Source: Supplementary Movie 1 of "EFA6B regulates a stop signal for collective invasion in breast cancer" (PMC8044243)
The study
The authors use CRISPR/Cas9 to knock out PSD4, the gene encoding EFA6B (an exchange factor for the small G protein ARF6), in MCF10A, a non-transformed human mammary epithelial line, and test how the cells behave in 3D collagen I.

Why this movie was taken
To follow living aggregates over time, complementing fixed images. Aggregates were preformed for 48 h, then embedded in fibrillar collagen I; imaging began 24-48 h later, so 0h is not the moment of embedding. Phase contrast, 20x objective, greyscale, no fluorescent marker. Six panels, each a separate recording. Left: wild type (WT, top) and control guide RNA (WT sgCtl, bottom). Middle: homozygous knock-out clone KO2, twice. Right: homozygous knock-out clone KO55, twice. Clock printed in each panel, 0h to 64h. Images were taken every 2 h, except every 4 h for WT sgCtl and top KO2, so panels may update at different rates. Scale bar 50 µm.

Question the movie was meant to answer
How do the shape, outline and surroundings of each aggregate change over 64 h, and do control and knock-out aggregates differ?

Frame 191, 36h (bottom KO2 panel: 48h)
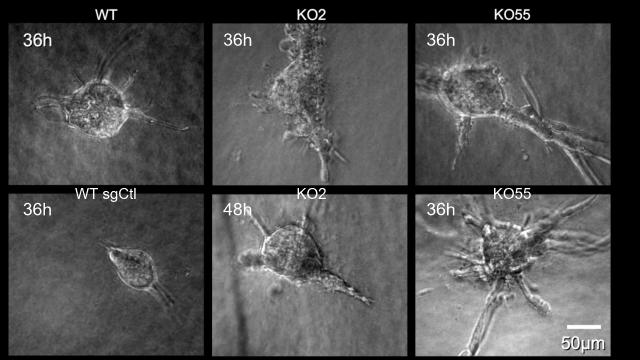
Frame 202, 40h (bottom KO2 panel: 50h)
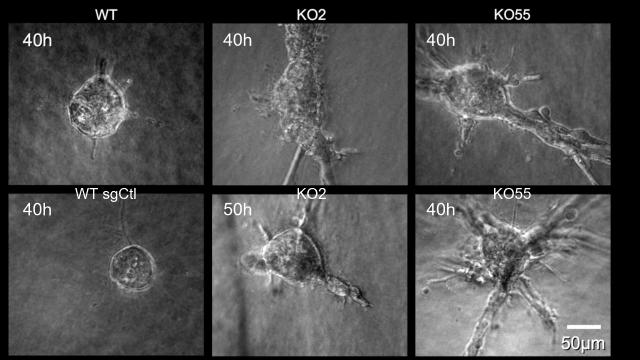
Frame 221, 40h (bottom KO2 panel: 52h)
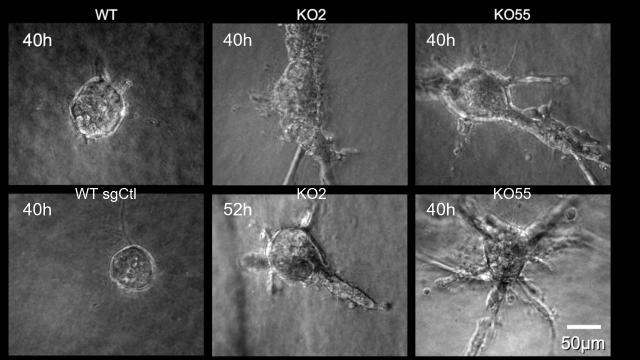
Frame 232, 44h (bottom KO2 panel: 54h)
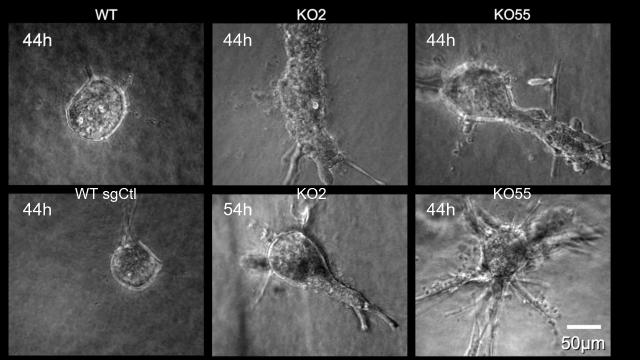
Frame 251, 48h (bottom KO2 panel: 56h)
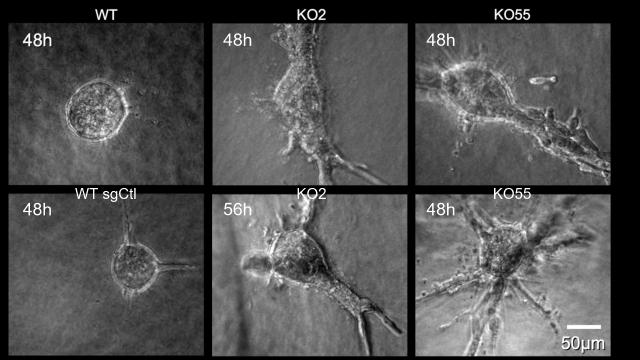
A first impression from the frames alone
Knock-out fronts collapse into clusters of rounded knobs and then regrow. Seen: an arm of lower KO55 ends in a cluster of small knobs in the later 36h image and is smooth and longer by the second 40h image. Lower KO2 turns two long prongs into a knot of rounded swellings between 56h and 58h, then sends straight processes out of it by 60-64h. Upper KO2 carries a knob cluster on a side leg at 56h that is gone at 60h. No comparable cluster is obvious on the control processes. Inference: this may be a recurrent state of knock-out fronts, such as elastic recoil after lost grip, blebbing under high contractility, or switching between protrusive and blebbing migration, rather than unrelated accidents. The notes treat the episodes separately.

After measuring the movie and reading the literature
One invading front crumpled into knobs, then regrew
In three of four EFA6B-knock-out breast cell clusters a protruding arm turned into a bunch of small knobs, but the full sequence of pulling back and regrowing was clear in only one of them, and one of two normal clusters showed a smaller version, leaving beads behind when its arms pulled back.

The tests that would settle this, imaging every few minutes with actin, membrane and death markers and inhibition of contractility, cannot be run on this movie. What follows is shape seen every 2-4 h in four knock-out and two control aggregates.

A knob cluster on a process appears in 3 of 4 knock-out aggregates, and neither control has one that size. The full sequence of withdrawal, knobs and durable regrowth is clear in 1 of 4, lower KO2. Two smooth prongs at 56h become a knot at 58h and send out straight processes by 60h. The 4x movie of the same aggregate agrees: the prongs lose about 25 and 20 um and largely or fully regain reach within 4 h (rescaled by). The strand then invades to 120h, so this knot was not the death of the front. It is knobby again at 80h, but the change in reach is within error.

In lower KO55 a tapered arm shortens at 34h, is a blunt club at 36h and bears about ten knobs at 38h. A thin tip returns at 40-42h, then the knobs come back and stay as bead-like bodies to 64h. Death of the leading cell is a serious alternative there. The upper KO2 leg has knobs at 52-56h without losing its thin tip. The upper KO55 front advances without a cluster until it leaves the field. These two speak against a general collapse state.

Nor is the control clean: WT withdraws three processes between 36 and 38h; two end in a bead or knob, and one bead stays in place for about 16 h above blank contrast. A difference per process between genotypes is untested.

The simplest reading is withdrawal of tense processes with surplus surface gathered into blebs and beads. Raised contractility in the paper is compatible, not evidence for these events; KO2, with the clearest collapse, has the smaller pMLC rise. ROCK1+2 depletion changed neither pMLC nor invasion in KO55, which weakens a ROCK-driven switch. No knobby front is seen to advance by its knobs. Drift, splices and background jumps do not explain it.

The text, reviewer reply, Figs 1, 5, 6, 7 and Supplementary Fig. 5 do not show or mention it in the parts read; other figures were not viewed. Bleb-like storage of surplus surface after rounding (PMC4807848) and contraction of mammary branches under tension (PMC8115695) are published. What is left as new is the setting, from one clear aggregate.

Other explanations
(a) Death or fragmentation of the leading cell (about 20% overall, about 40% for lower KO55). For: bead-like bodies persist about 20 h there. Against: lower KO2 front invades to 120h; a thin tip regrows from KO55 at 40-42h.
(b) Recurrent switch between protrusive and blebbing migration (about 8%). For: 2 knobby states in one front, both followed by straight prongs. Against: 1 of 4 aggregates; no case of advance by knobs. The ROCK version the first reader named is weakened, not excluded: depleting ROCK1+2 in KO55 left pMLC and invasion unchanged, whereas MRCK or ARP3 depletion reduced invasion.
(c) Cells bunching, dividing or exchanging the lead at the tip (about 12%). For: largest KO2 knob about 12-15 um, near cell size. Against: most knobs are smaller. No nuclear marker.
(d) Focus section through tangled processes (about 3%; more for upper KO2). Against: the KO2 knot appears with two objectives. No z-stack.
(e) Splice, drift, shared disturbance (about 2%): not detected. WT and lower KO55 both change by 38h, so a common handling event for that pair is not excluded.

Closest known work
Nearest opened: PMC4807848, rapidly rounding CHO cells store excess surface in bleb-like protrusions and lose a little in retraction fibres. Same principle; differs in single cells detaching in 2D, with blebs of mean radius 0.25 um, so knobs of several um may not be the same object.
PMC8115695 (opened): human mammary organoid branches in collagen advance by non-continuous contractions, shorten when matrix ahead is cut, exchange leader cells. Same tension-bearing fronts; no knobs in passages read.
PMC4072770 (opened): Arp2/3 inhibition makes MCF10A bleb and intermittently retract in 2D. Same line; the paper instead makes KO invasion depend on Arp2/3.
PMC3972096 (opened): MCF10A protrusions pull and align collagen.
Abstracts only: PMC5906457, PMC7617726, PMC6863396.
Left as new: only the setting, a collective EFA6B-null strand tip that becomes knobby and regrows, seen clearly in 1 aggregate.

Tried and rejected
'Recurrent state of knock-out fronts' narrowed: 1 of 4 aggregates. 'Absent in controls' narrowed: no large cluster in 0 of 2, but WT has the small form. Sector reach saturated at the box edge and is discarded. Strip tip detector failed at 20x for both KO panels (reports 0 for visible arms); only its Movie 2 output is used, rescaled, from hand-placed lines. Blob counts also rise in sgCtl (2 to 27) and WT (0 to 30) strips as other structures enter, so they are not specific to knobs and no genotype rate is claimed. Along/across gradient ratio goes from 0.15 to 0.41 in the KO2 right prong but is inconsistent at 20x. Zero-shift correlation is uninformative: blank background 0.8 or more, beads lower (KO55 0.11-0.78 after 54h), which does not support stationarity; KO55 bead persistence rests on images and kymograph. Particle search outside 58-60h hits the cell body and is not used. A rate per process could not be made: too few aggregates, unequal process number, 4-h sampling in sgCtl and upper KO2.

